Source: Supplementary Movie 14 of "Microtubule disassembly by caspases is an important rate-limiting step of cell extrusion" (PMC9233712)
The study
The authors film cell extrusion, the expulsion of cells from an epithelium, in the Drosophila pupal notum (back of the thorax, a single-layer epithelium), and ask how caspases, actomyosin and microtubules take part in it.

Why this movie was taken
It tests caspase activation in chosen cells. Clones express optoDronc-GFP, a Drosophila caspase-9 activated by blue light. Top row: optoDronc alone. Bottom row: optoDronc plus p35, an inhibitor of effector caspases. Columns, all greyscale: left, SirTubulin (injected dye, microtubules); middle, E-cad-tdTomato (cell-cell junctions, apical outlines); right, GFP marking the clone cells; cells without GFP are outside the clone. The tissue is exposed to 488 nm light during imaging, one stack per min; images are probably local projections of apical planes. The printed clock runs from 0 to 189 min. The top panels are black in the last frame, probably because that recording is shorter. Scale bars 10 µm; the two rows differ in magnification.

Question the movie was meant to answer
What happens to the microtubule signal and apical outline of clone cells after blue light exposure, with and without p35?

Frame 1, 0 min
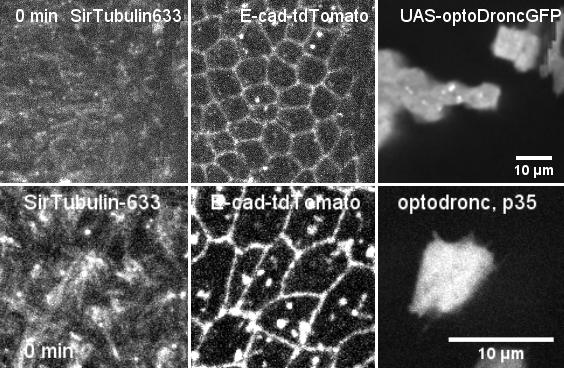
The pupal notum is a single sheet of epithelial cells held together by E-cadherin junctions, which ring each cell apically and carry actomyosin tension between neighbours. Microtubules fill the apical cytoplasm, and in other epithelia they support cell shape and transport. A cell leaving this sheet shrinks its apical outline until its neighbours close over it. Here clone cells carry optoDronc, an initiator caspase that blue light should cluster and activate. Dronc normally activates the effector caspases Drice and Dcp-1 [PMC5313127]; p35 blocks those two but not Dronc itself [PMC9754590], so it tests whether Dronc needs them to alter microtubules and apical area.

At the start of exposure the clones are still integrated in the sheet. Without p35, GFP marks a narrow string of cells joined to a broader part, and a separate patch. With p35 it marks an island of two adjacent cells, divided by one junction, with a few thin spikes already at its corners. E-cadherin outlines are continuous, with no clone cell obviously constricted. SirTubulin forms a diffuse, fibrous meshwork with no loss in the clones; one of the two p35 cells is already richer in it than its neighbours. Bright GFP spots in the clone without p35 could be early optoDronc clusters or vesicles; one frame cannot tell. E-cadherin dots inside cells are probably endocytic or secretory vesicles. Dye signal should be compared within each row, since magnification and brightness differ.

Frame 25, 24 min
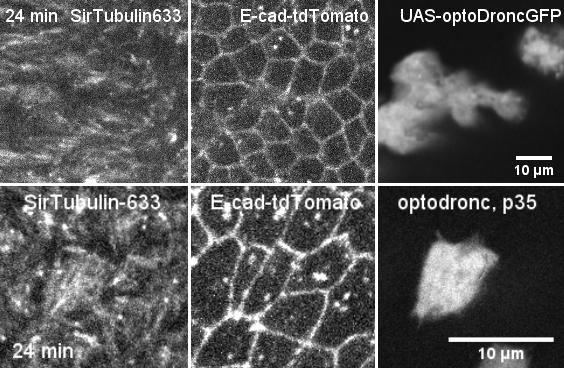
Without p35, the clone cells constrict their apices and begin to lose microtubules together, cell group by cell group. The string goes first: its two end cells keep about 50 µm² each until about 6 min, shrink to 16 to 18 µm² by 15 min and cannot be outlined by about 20 min, while neighbours outside the clone broaden. SirTubulin over the string falls from about 12 to 13 min to roughly 80% of its level relative to GFP-free tissue. At that moment the string's E-cadherin outlines are still traceable at over half their size, so the drop is unlikely to be only the apex sinking out of plane. Constriction starts slightly earlier or at the same time; this does not show that one causes the other. By 23 to 24 min the separate patch and one end of the broad part also darken in SirTubulin as their outlines blur, whereas the other cells of the broad part keep both.

The bright GFP spots mostly disappear by 16 min despite continued light, which weakens the idea that they were accumulating Dronc clusters, and the GFP becomes mottled, probably by vacuoles. Outside the clone SirTubulin instead becomes more fibrous and aligned, perhaps through dye uptake.

With p35, the two clone cells keep their junctions and their microtubule meshwork. Their combined apical area is about 37 µm² at 12 min and 31 to 33 µm² by 21 to 24 min, still too small a change to call constriction.

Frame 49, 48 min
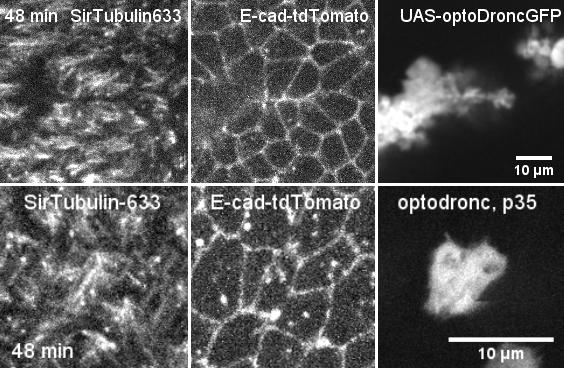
Without p35, the clone cells are now leaving the sheet, and microtubule depletion spreads to each group as it constricts. From about 28 to 32 min neighbouring cells meet along a sharp E-cadherin line where the string lay, suggesting that they have closed over it, and the GFP beneath thins into a beaded thread. The separate patch shows the depletion most clearly: its SirTubulin drops to about half by 32 min across the whole GFP area, inside a boundary of intact neighbours, so the loss follows clone identity.

The last cells of the broad part still have clear outlines and filaments at 27 min. Their outlines shrink from about 30 min and are lost by about 40 min, while their SirTubulin falls from about 34 min to little more than half by 44 to 48 min. Constriction and depletion again run together, with constriction if anything slightly ahead. The SirTubulin-poor zone seen at 48 min is thus the latest stage of a sequence that began in the string. The patch rounds into blobs from about 26 min and the broad part breaks into bright lobes from about 40 min, as expected when effector caspases drive blebbing.

With p35, the clone does not fragment and keeps a dense, aligned microtubule bundle, mainly in one of its two cells. The pair's apical area has drifted down to about 29 µm², roughly a fifth below its starting value, while neighbours have not shrunk. At 48 min GFP-free round spaces, probably vacuoles, appear.

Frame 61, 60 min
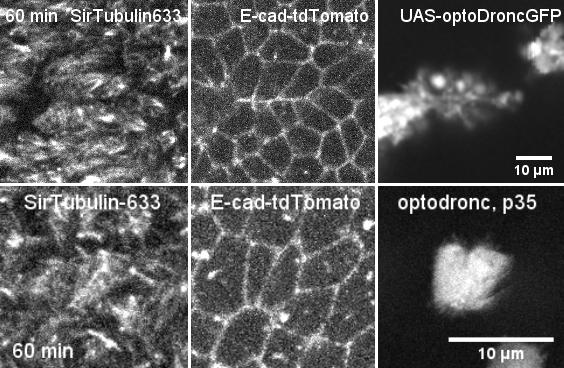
Without p35, the neighbours are probably still sealing the sheet over the dying clone, working from the narrow string toward its broader part. The sharp E-cadherin contact extends in that direction, and its straightness fits new junctions under tension. The SirTubulin-poor zone narrows from the string side as microtubule-rich neighbours move in, and SirTubulin also returns over the separate patch after about 52 min. Since the GFP there is in rounded fragments, this looks like neighbours covering the gap rather than microtubule recovery in clone cells. At the far end of the broad part the signal stays low to 60 min. Meanwhile the clone's broad lobe dims and breaks into rounded GFP bodies, probably apoptotic fragments beneath the sheet.

With p35, the clone stays whole. Its GFP-free spaces fade by about 54 to 56 min, so they were transient. The pair's apical area levels off near 29 µm², about 20% below the start, while GFP still fills a somewhat wider outline, which includes deeper cytoplasm. This is a slow, partial reduction, unlike the near-complete loss within about 15 min in the string without p35. The microtubule bundle persists, more diffuse and fluctuating but without depletion. So far, blocking effector caspases prevents fragmentation, microtubule loss and expulsion, though the extent of Dronc activation is not measured here.

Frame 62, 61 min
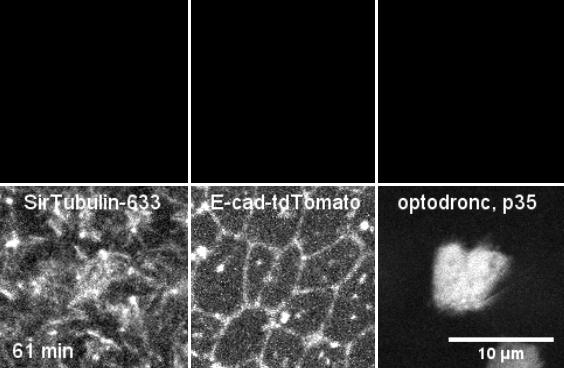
With p35, the clone cells hold their place in the sheet, and nothing decisive changes over this single minute. The GFP island keeps its area and compact, two-lobed form, with only a small GFP-free spot at one corner, probably another transient vacuole like those seen at 48 min. E-cadherin still rings the clone. The junction inside it looks fainter and more dotted, but one minute cannot separate remodelling from noise or a slight focus shift. The microtubule bundle is less sharply defined, while SirTubulin signal remains over the clone, which fits turnover or movement of filaments better than clone-wide disassembly.

The recording without p35 ends at 60 min, so its blank panels say nothing about the tissue, and whether the neighbours fully sealed over the broad part of that clone is not shown. By that time those cells had fragmented, whereas the p35 cells remain intact. From here the movie can only test whether Dronc acts more slowly when effector caspases are blocked.

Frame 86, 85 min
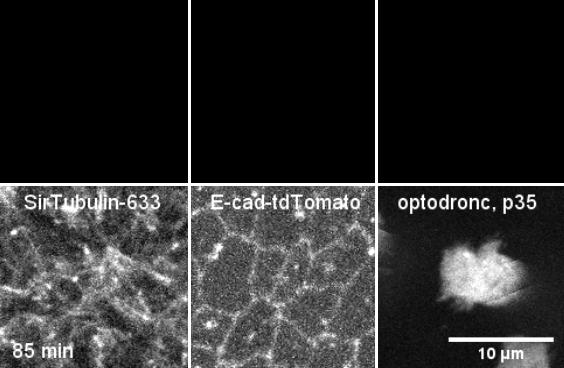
With p35, the clone cells stay in the sheet but their apices keep shrinking slowly and their edge projections grow. The thin spikes present at the island's corners from the start become broader and more numerous from about 69 to 73 min, so by 85 min the GFP border is ragged at several corners. These could be protrusions extending over or between neighbours, or an uneven lateral membrane seen slightly deeper in the tissue. They do not resemble the rounded lobes of the fragmenting cells without p35. Small GFP-free spots come and go, as before.

The pair's combined E-cadherin outline falls from about 28 to 26 µm², nearly all of it in the microtubule-rich cell, while most adjacent cells keep their area. GFP increasingly extends beyond that outline beneath a neighbour, so the GFP silhouette hides the apical change. Junctions fade evenly across the whole field, which fits bleaching better than Dronc-specific junction loss.

Microtubules keep reorganising: the bundle over the clone sharpens, blurs and shifts without lasting depletion. Dronc, if active, has still not visibly cleared microtubules or expelled these cells while effector caspases are blocked, yet a slow apical reduction proceeds.

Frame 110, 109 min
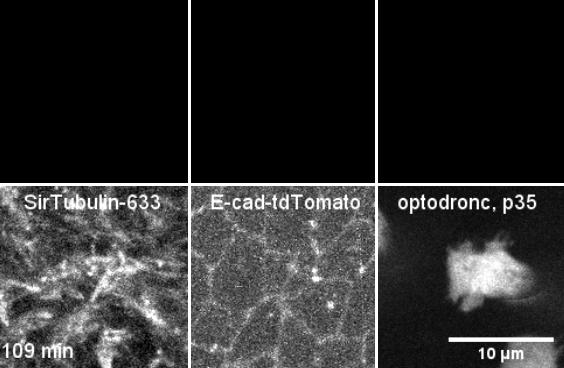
With p35, the clone cells shrink their apices further yet keep their microtubules, which concentrate there. The pair's combined E-cadherin outline falls from about 26 to 20 or 21 µm² by 109 min, a little over half its starting area, while the cells around it hold theirs. The microtubule-rich cell has lost about half its apex and the other about a fifth.

SirTubulin over the clone starts as a diffuse mesh with a few thicker filaments. From about 97 min it gathers into thick strands meeting at a hub, mostly inside the shrinking apex of the microtubule-rich cell, and by 101 to 109 min these form a branched array. Signal per unit area inside the outlines rises, the opposite of depletion, as if filaments were being packed into less apical space. Strands in GFP-free cells become more aligned but not brighter or coarser overall, so dye stabilisation across the tissue (SirTubulin is taxane-based [PMC6994698]) does not readily explain a hub concentrated here, although the dye could still help it persist.

The edge projections become broader and blunter, again without fragmenting lobes. E-cadherin fades steadily across the field, but the outlines remain traceable over neighbouring time points, and no ring of neighbours closes over these cells. Effector inhibition still appears to prevent their expulsion.

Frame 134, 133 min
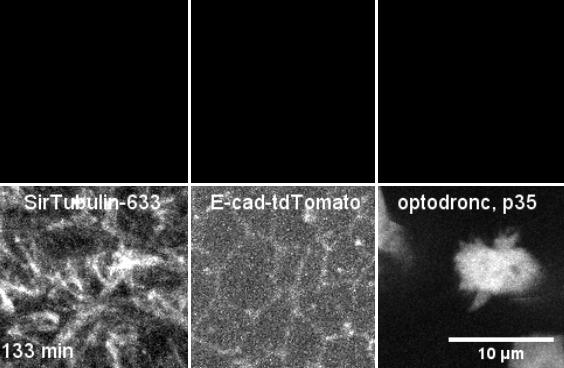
With p35, the clone cells still hold their place and keep their microtubules more than two hours into light exposure, and their apical shrinkage nearly stops. The pair's combined outline stays near 19 to 20 µm², about half its starting area, with both cells and the junction between them still recognisable at 133 min. They have therefore constricted partly but not closed.

SirTubulin strands over the island repeatedly rearrange, loosening into a mesh around 121 to 125 min and then gathering by 129 to 133 min into a compact, bright hub with short radiating strands, again centred on the apex of the microtubule-rich cell. This argues for turnover and rebundling rather than progressive disassembly, though the dye itself may steady the filaments.

The GFP body keeps roughly its area, with slightly rounder margins, because it includes cytoplasm deeper than the apex. One projection narrows from a blunt lobe into a thin spike, suggesting a mobile cell edge, perhaps a basolateral protrusion, rather than apoptotic blebbing. A small GFP-free spot, probably a vacuole, is again visible. E-cadherin contrast declines gently and without a step across the field, as expected from bleaching, and no neighbours close over the clone.

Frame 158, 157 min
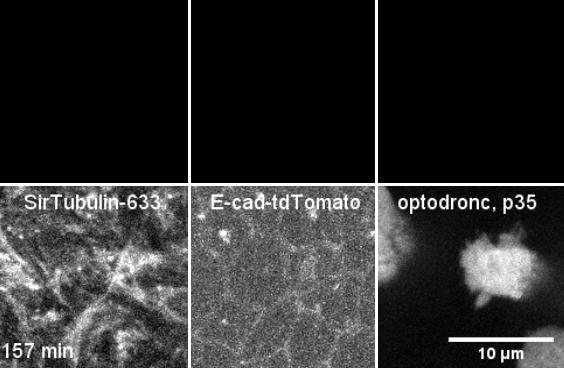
With p35, the clone cells remain intact and keep their microtubules past two and a half hours. The bundled SirTubulin hub persists over the island, opening into a triangular network around 137 to 141 min and becoming less compact by 157 min without emptying out. Curved strands also sharpen just outside the clone, but the hub stays coarser and brighter than most GFP-free tissue, so the concentration is local.

The island's GFP appears shorter on one flank by 157 min, but that flank dims, extends again and changes along abrupt straight steps, so shifting projection depth is likelier than steady constriction of the cell body. One spike shortens to a stub, consistent with a retracting cell process, and no rounded apoptotic lobes form.

The apical outline is now faint and increasingly filled with diffuse E-cadherin. Where it can still be followed it encloses roughly 17 to 20 µm², so the partial reduction is kept without clear progress to closure. Effector inhibition still prevents visible fragmentation and microtubule loss.

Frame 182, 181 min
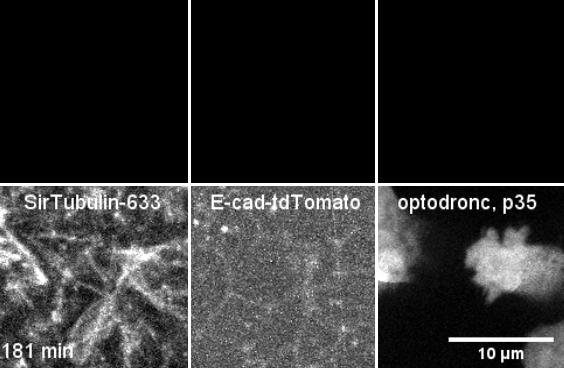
With p35, the clone cells still sit in the sheet after three hours of light, with neither fragmentation nor microtubule loss. The GFP flank that had shortened by 157 min spreads outward again from about 165 min and by 181 min extends further than before, so that shortening was not constriction of the cell body. The dimmer, smoother extension is probably deeper lateral cytoplasm entering the projection, since it lies beyond the cells' apical outline, though real cell spreading is possible.

The opposite border bears distinct blunt fingers by 181 min, while one spike lengthens around 165 min and then shortens. This fits mobile basolateral protrusions better than detaching apoptotic lobes.

The SirTubulin hub persists as its strands rearrange, forming a sharp V around 165 to 169 min and a crossing array by 181 min. The only comparably bright strands lie at the edge of a second GFP-positive patch; most GFP-free tissue stays dimmer. E-cadherin is weak, but the averaged signal still places the island's apex at roughly 15 to 20 µm², about half its original size, so the cells remain partly constricted and unexpelled while p35 blocks death and depletion.

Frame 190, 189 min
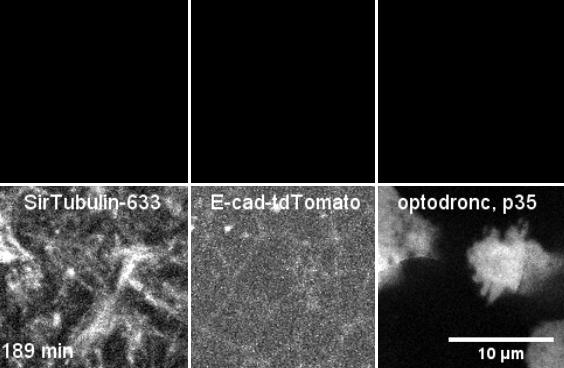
With p35, the clone cells end the recording still in the sheet, with GFP-positive cell bodies and a microtubule hub, after 189 min of light. The hub keeps its branched form and its brightness over these last minutes. A thick strand at the edge of a second GFP-positive patch nearby loses its sharp end by 189 min, either through local rearrangement or a focus change. GFP-free cells also keep their filaments, but these are mostly less bright, so the coarsest strands are associated with the clones.

The island's projections become thinner and more finger-like without detaching, fitting mobile basolateral protrusions. Its dim flank narrows and the second patch changes outline abruptly at 189 min, which probably reflects projection depth.

Effector caspase activity therefore appears necessary for the fragmentation, microtubule depletion and complete apical closure seen without p35, provided Dronc was activated in both clones. It does not appear necessary for all apical shrinkage, since this pair slowly lost about half its apical area while keeping its microtubules. E-cadherin is nearly lost in noise in single frames, so the very last apical size is uncertain.

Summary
Cells of the notum epithelium hold together through apical E-cadherin junctions, and the sheet stays closed when neighbours replace a departing cell. Dronc normally activates effector caspases, which dismantle the cell; p35 blocks that step. Without p35, clone cells constrict and lose microtubule signal in sequence. The narrow string shrinks from about 6-9 min and dims in SirTubulin from 12-13 min; the separate patch and one end of the broad part dim from about 23 min; the last broad cells shrink from about 30 min and dim from about 34 min. Neighbours meet along a sharp new junction over the string from about 28-32 min, and GFP breaks into rounded bodies, from about 26 min in the patch and 40 min in the broad part. At 60 min, the last frame of this row, sealing over the broad part is not shown. With p35, the two-cell island stays unfragmented to 189 min. Its apical outline falls slowly from about 36 to 29 µm² by 60 min and to about 20 µm² by 109 min, then changes little. Its microtubules persist and gather into a hub after 97 min. Thin spikes present at the start become ragged and finger-like projections.

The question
The movie answers in good part. Without p35, SirTubulin drops specifically in clone cells, closely with apical constriction and if anything slightly after its onset (compare 6, 12, 15 and 24 min in the string, 27, 36 and 44 min in the broad part). The string dims while its outlines are still in view, so sinking alone is an unlikely explanation, but the timing cannot show that depletion drives constriction. With p35, there is no depletion to 189 min; SirTubulin per apical area rises instead. Apical area is not fully preserved: it roughly halves over about 110 min while adjacent cells do not shrink in step, against near-complete loss within about 15 min in string cells without p35. Effector caspases therefore seem needed for depletion and for rapid, complete closure, but not for all shrinkage. This rests on one example per condition, and Dronc activity is not measured in either.

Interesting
First, p35 cells shrink their apices slowly without losing microtubules, and their corner spikes grow into fingers (69-189 min). Dronc itself may act on actomyosin: in other fly tissue, stressed cells accumulate F-actin in a Dronc-dependent way [PMC9754590]. Ordinary fluctuation of two cells is the alternative. Confidence is moderate in the shrinkage, low about cause. Test with myosin and actin imaging in many clones, using p35 clones without optoDronc and catalytically dead optoDronc.

Second, the microtubule hub forms mainly inside the shrinking apex of one p35 cell, while GFP-free tissue does not coarsen to match. Filaments may be packed as the apex narrows, or SirTubulin, which is taxane-based [PMC6994698], may stabilise them and mask weak depletion. The hub is fairly certain, the cause is not. Test with tagged tubulin or EB1 without dye, and with different dye doses.

Third, string cells without p35 shrink almost together, and neighbours then join along one long, straight contact (about 30-60 min). The string may be closed over collectively, like a zipper under tension, rather than cell by cell. Confidence in the contact is high, in the mechanism low. Test with laser ablation of the new junction, myosin imaging, and clones of different shapes.

